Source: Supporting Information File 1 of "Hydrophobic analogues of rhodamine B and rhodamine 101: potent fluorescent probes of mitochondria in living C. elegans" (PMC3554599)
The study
The authors made two rhodamine-like red fluorescent dyes, HRB and HR101, in which the carboxylate of rhodamine B and rhodamine 101 is replaced by a methyl group, and tested them against older rhodamine dyes as mitochondrial stains in living C. elegans.

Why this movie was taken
To follow stained organelles over time in a living adult worm (the paper's strain is wild-type N2), fed HRB at 1 nM for 2 h, then immobilised with polystyrene beads on an agarose pad. HRB is the only marker, intended to label mitochondria; no second marker is shown. One panel, laser scanning confocal; the black-red-yellow-white colours appear to be an intensity scale (not explained in the paper). Anterior is toward the top, ventral is left. The distal (mitotic) gonad arm is on the right half of the animal, the proximal oocytes on the left. One frame every 3.3 s, 100 frames, printed clock 00:00 to 05:26 (min:s). No scale bar; whether it is a single plane is not stated.

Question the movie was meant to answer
What, if anything, do the HRB-labelled structures in the gonad do over about five minutes, in position, shape and connection to each other?

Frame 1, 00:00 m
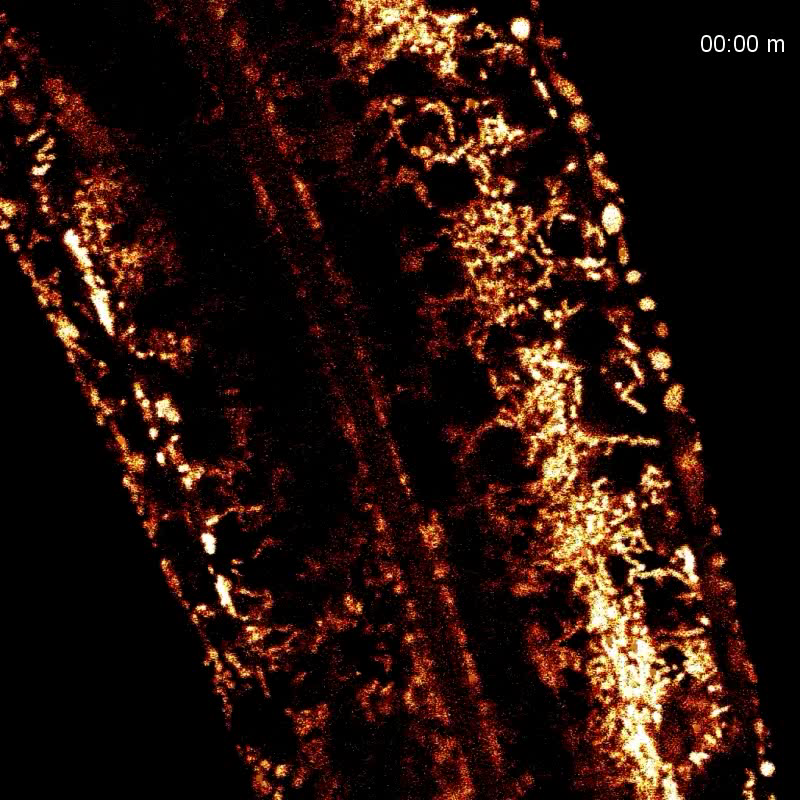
The hermaphrodite germline is a syncytium: in the distal arm, germ cells line a shared cytoplasmic core, the rachis, and each opens into it. In other work, cytoplasm flows through this core (PMC8548275), and near the gonad turn actin-dependent streaming delivers mitochondria to growing oocytes (PMC7206027). HRB is a lipophilic cation, so it should collect in mitochondria according to their negative inside potential, making position and connection visible without a transgene.

At the start, the distal arm holds a dense, strongly labelled mitochondrial population along its axis, probably in the rachis. Round dye-free spaces of germ-nucleus size flank it, and thin labelled tubules run out between and around them, so mitochondria seem to occupy the narrow cytoplasm linking germ cells to the core. Many are threads or branched networks, although another study found mostly globular mitochondria in the distal arm and elongated, more polarised ones in oocytes (PMC7206027); touching neighbours could also pass for connected threads. Here the proximal side is instead dimmer and patchier, with a few intense elongated bodies near the body wall, perhaps in sheath or muscle. The larger round bodies along the opposite edge lie outside the germline and may not be mitochondria.

One frame cannot show movement. The test is whether these tubules travel, bend, fuse or divide, separately from whole-worm drift.

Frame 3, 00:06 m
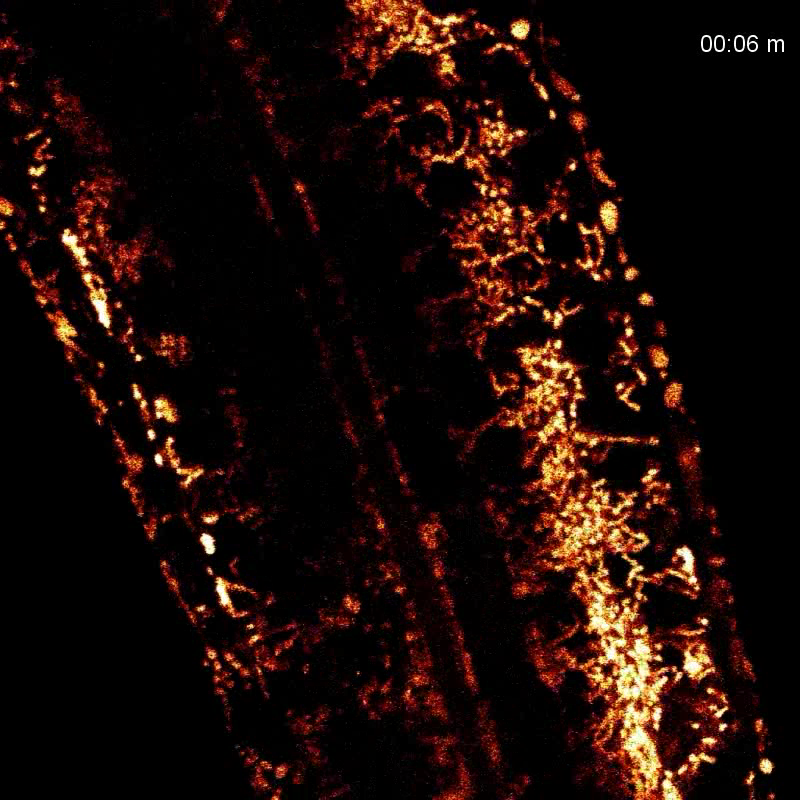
Over these six seconds the germline mitochondria largely stay put and keep their shape. The straight tubule running outward from the dense axis toward the body wall keeps its length and attachment, and the hooked thread beside the neighbouring nucleus-sized space keeps its bends. The cytoplasm in the rachis is therefore not carrying these mitochondria along at a speed visible yet, as expected if streaming is slow or they are tethered to cytoskeleton or squeezed between nuclei.

The clearest local change is around one dye-free space near the outer edge: the short segment capping it fades out, and the intense clump below it thins to a few grains while the threads beside it persist. Small movements out of the optical section could do this, so it is not evidence of fission.

HRB signal also falls across the animal, by nearly half in the weakly stained tissue between the two gonad arms but only about a quarter in the dense axial mass. Released dye should raise the diffuse signal, and bleaching should take a similar fraction everywhere, so neither mitochondrial depolarisation nor bleaching fits well. The same structures stay recognisable, so an imaging effect at the start of the scan is the likeliest reason.

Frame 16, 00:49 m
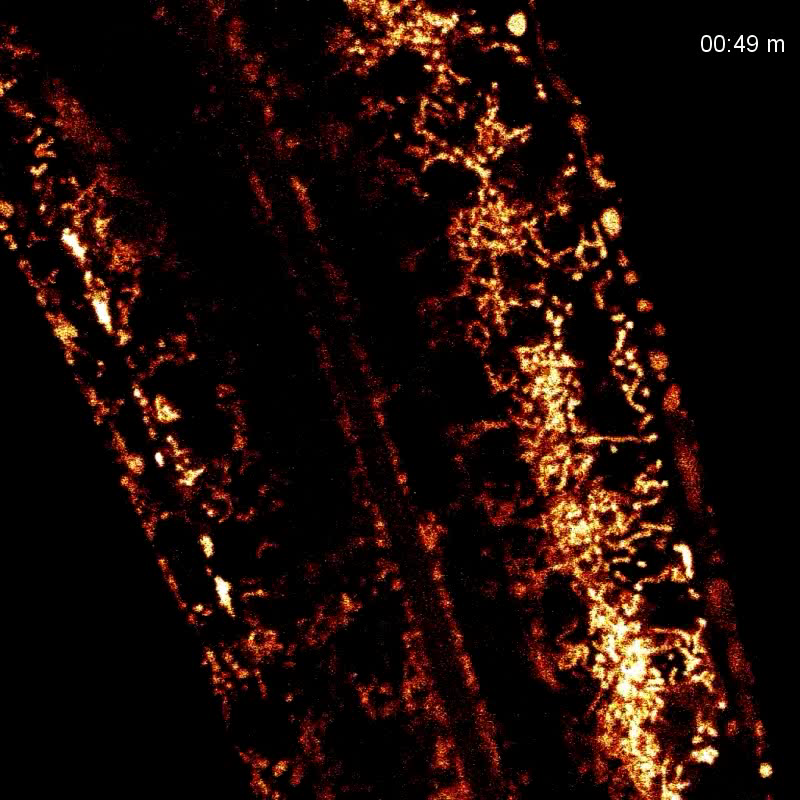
The germline mitochondria are remodelling locally while the population as a whole stays put. The straight tubule keeps its place and attachment on the dense axis, so there is still no visible net flow of the mitochondrial mass along the rachis and little sideways drift of the worm.

Change is concentrated in the peripheral cytoplasm between nucleus-sized spaces. Near the intense hooked body, short threads progressively reach outward from the axis, while the hook's looped outline resolves into a compact bar with a thinner, beaded strand. Below it, the clump opens into branches arching around a dark space. On the opposite side of the axis, a thread arching over another dye-free space loses its contact with the dense mass. Mitochondria may be sliding or bending along cytoskeleton here, but because oocyte-side structures also come and go, slow axial drift is probably exposing new parts of the network. The neck of the long bright proximal body thins but is not clearly cut, so this need not be fission; tilting out of plane would look the same.

The weak proximal signal stays low, recovering only slightly from its early fall, and the axial mass keeps its brightness. A drop that stops after the first seconds is not continuing bleaching, and there is no sign of general depolarisation.

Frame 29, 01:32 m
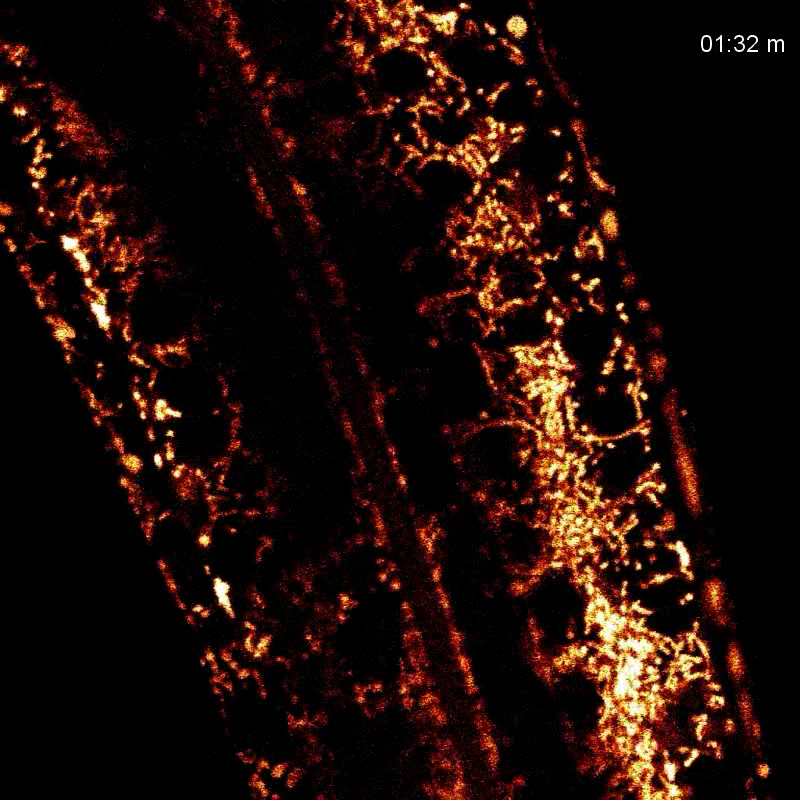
The clearest change is that the outward tubule bends without leaving its place. It stays nearly straight until about 01:12, then curves over the next 20 seconds, its outer end shifting toward the neighbouring nucleus-sized space while its base stays on the dense axis. This favours flexible mitochondria held at points along the narrow cytoplasm, bent probably by cytoskeletal pull or by germ cells shifting around them, although tilt through the optical section could add to the curve. On the opposite side of the axis, the thread that has arched over a dye-free space since the start regains contact with the dense mass by about 01:09, after the gap at its inner end at 00:49. A connection lost and restored within half a minute could be real detachment and contact, or the inner end leaving and re-entering focus.

Near the intense bar, the long threads from the axis give way to short pieces and grains while the bar itself persists. Fission is possible, but nuclear spaces and body-wall structures elsewhere sharpen too, so a focus shift is at least as likely.

Most of the axial mass shows no net transport. Its posterior part may be creeping toward the head, so far by only about an eighth of a nucleus-sized space. Strong HRB signal gives no sign of broad depolarisation.

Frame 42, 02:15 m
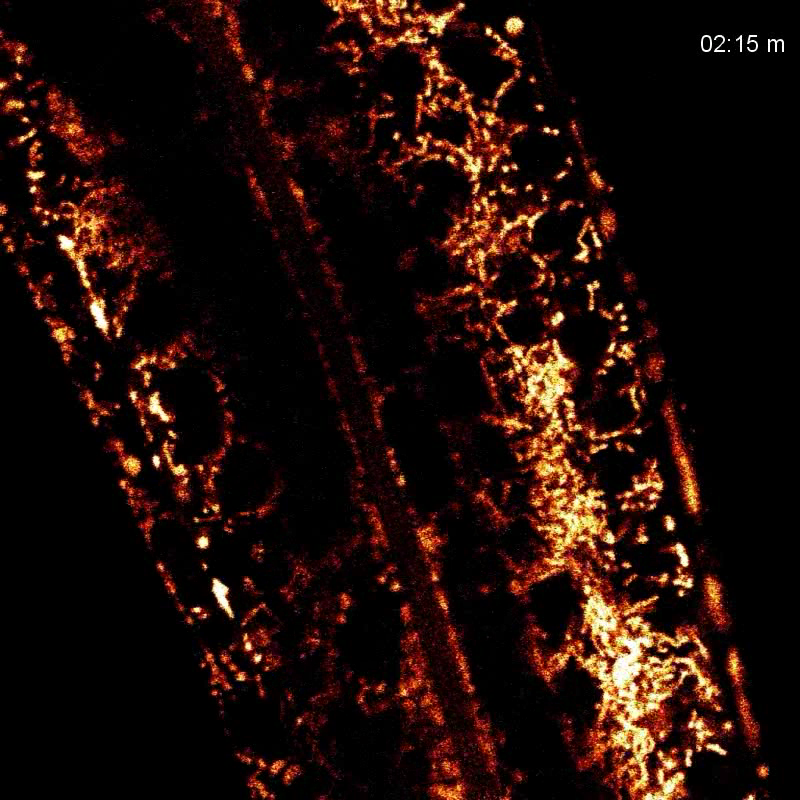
The germline mitochondria keep rearranging around nucleus-sized spaces while most of the axial mass stays in place, so there is still no clear net flow along the rachis. The curved outward tubule keeps its base on the axis and holds its arc until about 02:08; its upturned tip then fades, leaving the inner part on the axis and a bright grain beside it. The thread opposite has meanwhile faded along its outer length, leaving a stub at the axis. Fission or retraction could do this, but losing both in one region also fits their leaving the optical section.

Farther toward the tail along the same arm, tangled loops give way to a longer thread angling toward the body wall, held for several frames. This probably reflects mitochondria extending or sliding through peripheral cytoplasm, though fusion is not shown.

On the oocyte side, mitochondria now outline a large round space more completely, perhaps an oocyte nucleus coming into section. The long bright body beside it is drawn out, its two ends joined by a narrow strand, so the thinned neck at 00:49 was not a lasting cut.

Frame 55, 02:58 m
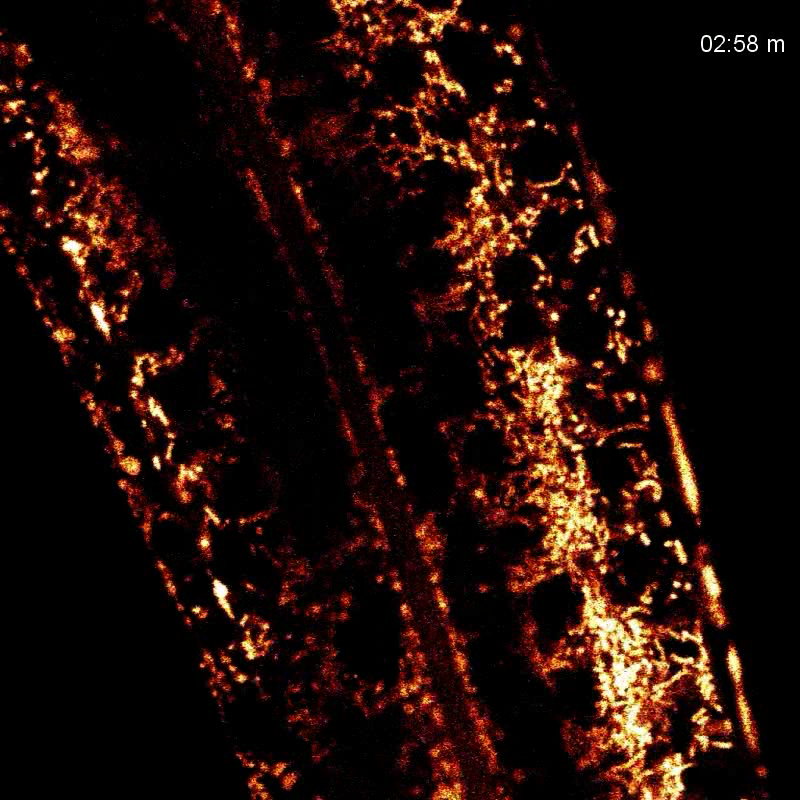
A germline mitochondrial thread extends from the axial mass and then bends around a germ cell. Near the lower end of the arm, a short stub lengthens outward until about 02:28. By 02:45 it curves along the edge of a nucleus-sized space, and by 02:58 only pieces remain. This ordered reach-then-bend suggests a mitochondrion sliding along cytoskeleton in the cytoplasm around the nucleus, but its breakup could be fission or loss from the optical section. Farther toward the head, the outward tubule's line is filled again: the inner part and an outer segment align by about 02:18, form an almost unbroken thread by 02:38 and still span the cytoplasm at 02:58. The break at 02:15 was therefore brief, whether the pieces rejoined or only came back into section. Closer to the body wall, an irregular clump resolves into a small hook, probably by bending or tilting.

A focus change clearly contributes: labelled spindle-shaped bodies along the body wall, perhaps in muscle, brighten and lengthen together, while the far side of the oocyte-side outline is lost. That outline's completion, noted at 02:15, was therefore temporary. Neighbouring nucleus-sized spaces hold their places, but the posterior axial mass has by now crept headward by about a fifth of one such space. This is slow movement at most, and section drift could mimic it.

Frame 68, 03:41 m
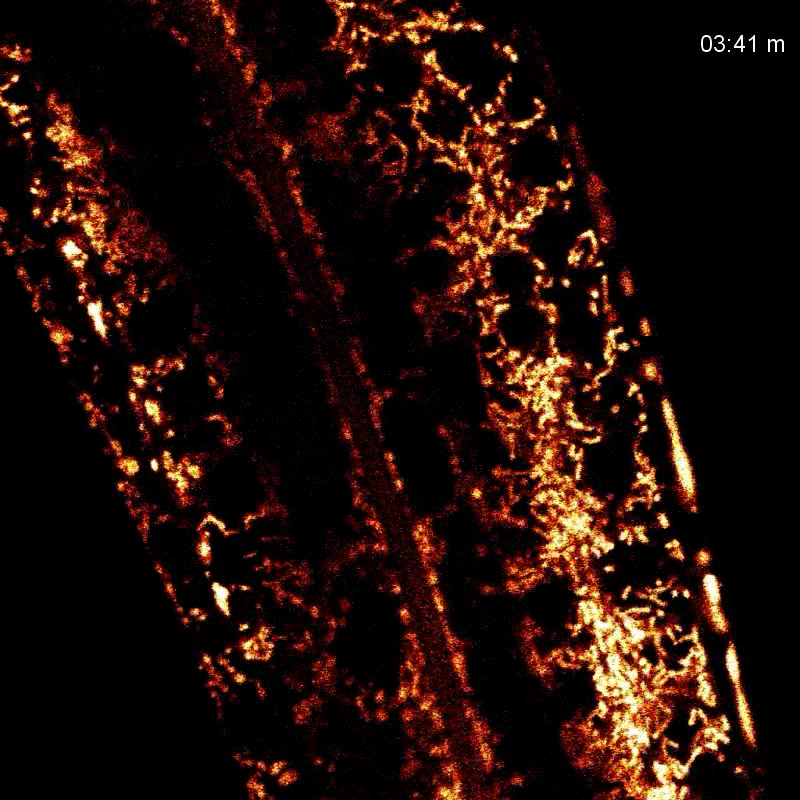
Mitochondria appear in the cytoplasm beside one nucleus-sized space near the lower end of the arm, while the axial mass shows little further displacement. Short threads line that space's previously sparse lower edge by about 03:18, and by 03:41 they form a branched fringe from the axis toward the body wall. Sliding along cytoskeleton or a shift of the germ cell could bring them in, but so could the section reaching the rim of the nucleus. The body-wall spindles keep their outlines but grow clearly brighter and fuller, so the section is still drifting and newly exposed network is a real alternative.

Just below, the diagonal thread from the axis to the peripheral chain is still present at 03:17, then gives way to shorter branches; fission is possible but unproven. Farther up the arm, the outward tubule is gone by 03:04, and other peripheral pieces become a more closed loop and a longer bent thread, which could be bending or contact rather than fusion.

The small hook of 02:58 has dissolved into an irregular chain, so it was only a transient shape. On the oocyte side, the strand joining the two ends of the long bright body is reduced to separate grains by about 03:20, either a real break or part of the body leaving the section.

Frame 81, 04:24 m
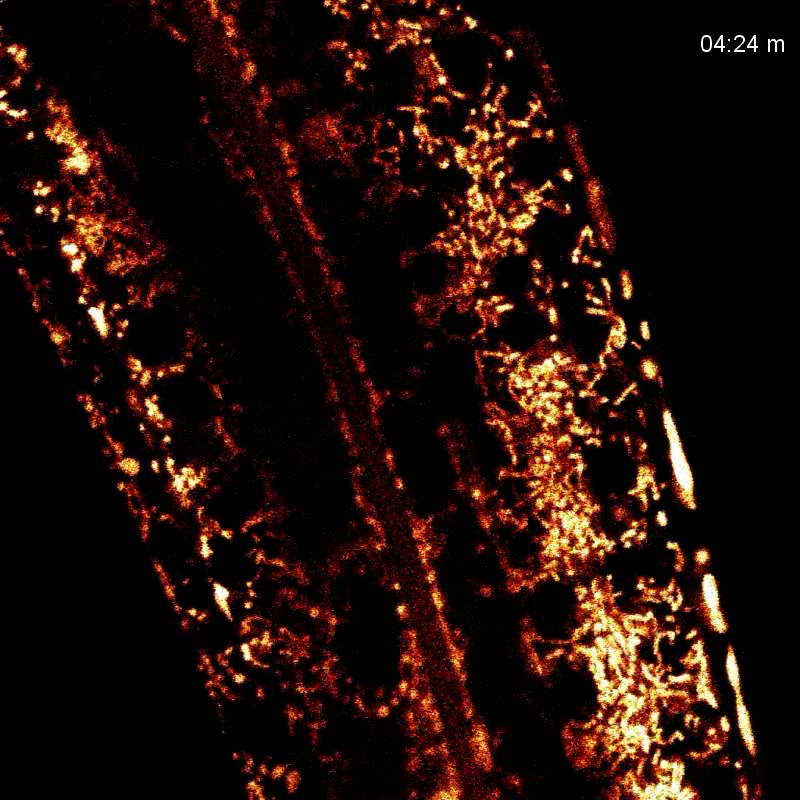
The germline mitochondria keep remodelling around stationary nucleus-sized spaces, but the network looks more broken up in the upper arm and more drawn out in the lower arm. Near the lower end, a crowded axial mass resolves by about 04:04 into distinct threads, many along the arm and some branching around a dark space toward the body wall. Mitochondria are probably sliding or straightening along cytoskeleton, though a slightly different section through the same tangle would look similar.

On the inner side, a broad bridge between two nucleus-sized spaces splits into strands, leaving one thin thread. The neck joining the middle and lower axial masses thins late, without either mass moving off, so there is no sign of net rachis flow.

Farther up, linked threads become short pieces while small body-wall bodies sharpen. That favours a focus shift over widespread fission. The fringe I described at 03:41 has mostly become short clusters, so it was temporary.

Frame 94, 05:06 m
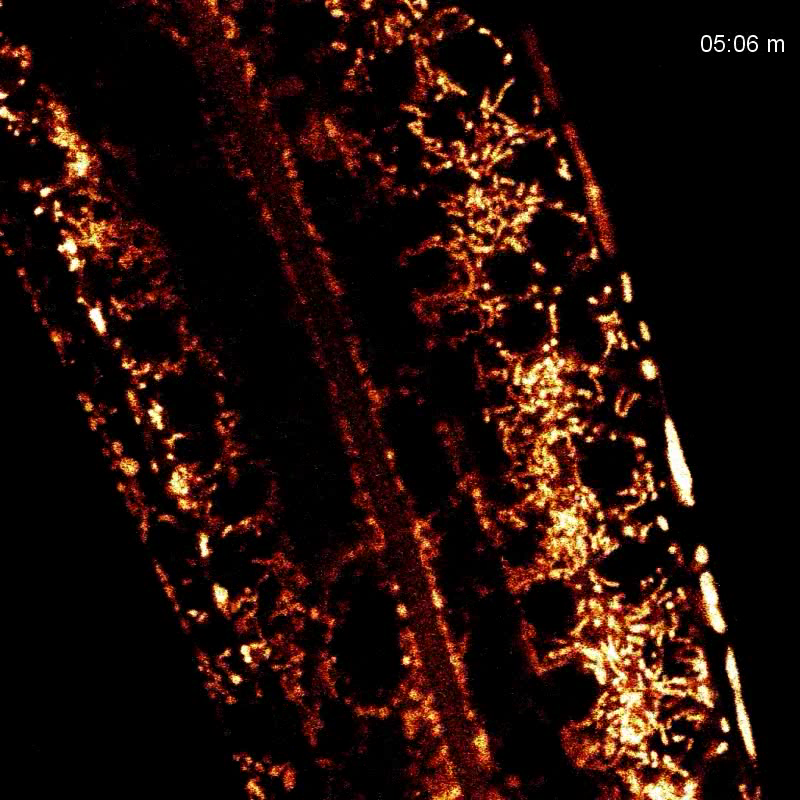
The germline mitochondria redistribute around the germ cells, and the dense axial population opens up in places without moving along the arm. In the middle mass, the part beside the large outer nucleus-sized space narrows by about 04:43, then shows a dim gap inside it, while a compact cluster stays just below. That space and the one between the middle and lower masses also become more fully outlined by mitochondria. The labelled body-wall spindles barely change, so a large focus jump is unlikely, but a small one bringing the section nearer the nuclear equators could produce both effects. Local sliding of mitochondria out of the core is the alternative.

The thin inner thread noted at 04:24 thickens again into a bridge by about 04:37, and in the lower mass separate threads spread toward the body wall. Farther up, threads again radiate from the axis, so the broken-up look I described at 04:24 was temporary and not lasting fragmentation. There is still no visible net rachis flow.

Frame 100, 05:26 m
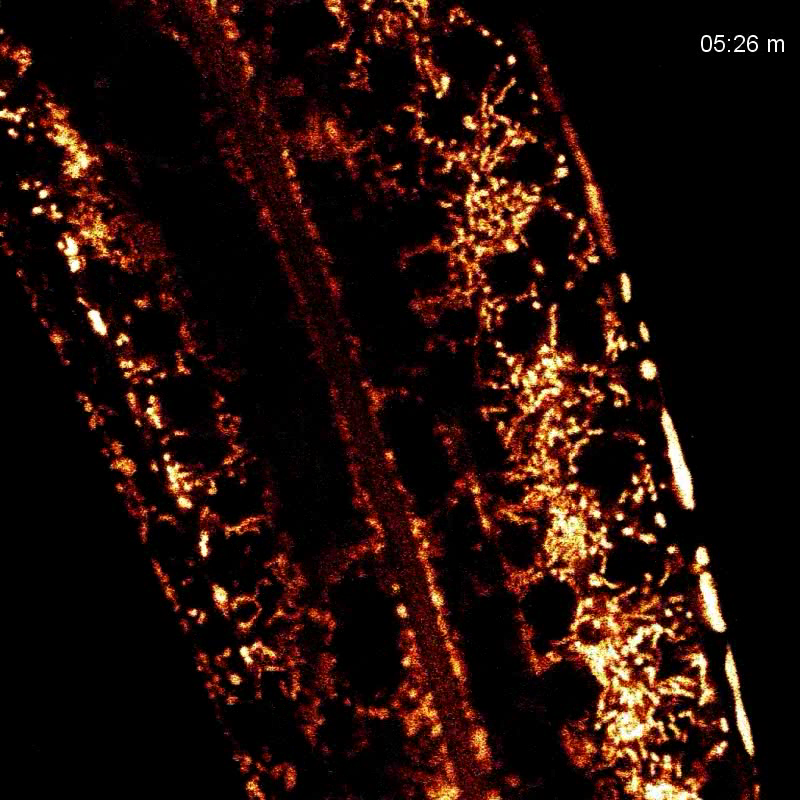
The axial germline mitochondria loosen further while staying in place. In the middle mass, the dense tangle beside the large outer nucleus-sized space gradually becomes separated short threads and grains, with the compact cluster just below it remaining put. Mitochondria also trace a more continuous, rounded rim around the space between the middle and lower masses, and a small dark gap opens within the lower mass next to it. Nearby body-wall spindles hardly change, so mitochondria are probably shifting locally around germ cells, though a slightly different section through the same tangle could do this too. Shorter pieces alone do not prove fission.

Over the whole movie, HRB-labelled mitochondria bend, reach and rearrange within minutes, most visibly around nuclei and toward the body wall. There is no fast flow along the rachis: most of the axial mass moves no more than the worm's own drift, and only its posterior part creeps headward, by about a quarter of a nucleus-sized space in five minutes. Axial labelling after the first seconds stays steady to the end, giving no sign of general depolarisation. Lasting fusion or fission remains unresolved, because connections repeatedly appear and vanish in what may be one optical section.

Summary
Germ cells of the hermaphrodite gonad share a cytoplasmic core, the rachis. HRB, a lipophilic cation, should collect in mitochondria according to their membrane potential. At 00:00 the distal arm holds a dense mitochondrial population along its axis, probably in the rachis, with threads running into the narrow cytoplasm around dye-free, nucleus-sized spaces. The oocyte side is dimmer and patchier.

Peripheral mitochondria then change shape within seconds to minutes. One straight tubule holds its form until 01:12, bends by 01:32 with its base in place, looks broken at 02:15, spans the cytoplasm again by 02:38 and is gone by 03:04. Another reaches outward until 02:28, then curves around a nucleus-sized space by 02:45. Cytoskeletal pulling or germ-cell shifts probably drive this. From 04:24 to 05:26 the middle axial mass loosens into short threads and grains without moving along the arm. Body-wall structures keep brightening from about 00:49 to 04:24, so the section drifted for much of the movie, and some apparent remodelling is surely newly exposed network. After an abrupt fall in the first six seconds, probably an imaging effect, axial labelling stays steady, with no sign of general depolarisation.

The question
Partly answered. The HRB-labelled structures keep their overall position: there is no fast flow along the rachis, and most of the axial population moves no more than the worm's own drift. The posterior part of the axial mass creeps toward the head by about a quarter of a nucleus-sized space, mostly before 03:00, while a neighbouring space holds its level. Individual threads change shape, most convincingly the tubule bending between 01:12 and 01:32 and the thread reaching then curving between 02:28 and 02:45. Connections also appear and vanish: a thread opposite the tubule loses contact with the axis at 00:49 and regains it by 01:09. The one separation that lasts, in a long bright oocyte-side body from about 03:20, may be outside the germline and may only be tilting out of view. Lasting fusion or fission is not shown, because what may be a single drifting section cannot separate it from overlap or loss of focus. HRB alone also does not prove that every labelled body is a mitochondrion.

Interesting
First, axial mitochondria show at most a slow creep, although other work describes cytoplasmic flow through the rachis (PMC8548275). They may be tethered, this region may stream slowly, or immobilisation may have suppressed flow. The creep would run toward the oocytes if this is the anterior arm, but a tilted section drifting in depth could mimic it. I am fairly sure there was no fast movement, but unsure why. Tracking mitochondria in volumes, alongside inert cytoplasmic particles in minimally restrained worms, would test this.

Second, threads bend around nucleus-sized spaces while anchored at the axis, suggesting cytoskeletal tracks between the rachis and the germ-cell periphery. I am moderately sure of the bending, but its cause is a guess. Fast volumetric imaging with membrane, tubulin and actin markers, plus acute disruption of each filament, would test it.

Third, distal germline mitochondria label more strongly than those on the oocyte side throughout, and many look like threads. Another study found the reverse: globular mitochondria in the distal arm, and elongated, more strongly TMRE- and DiOC6(3)-stained ones in oocytes (PMC7206027). The difference here could reflect density, dye access after a 2 h feed, depth or section rather than potential. The contrast is clear, but its meaning is not. A potential-independent mitochondrial marker, compared with HRB before and after an uncoupler, would separate these.

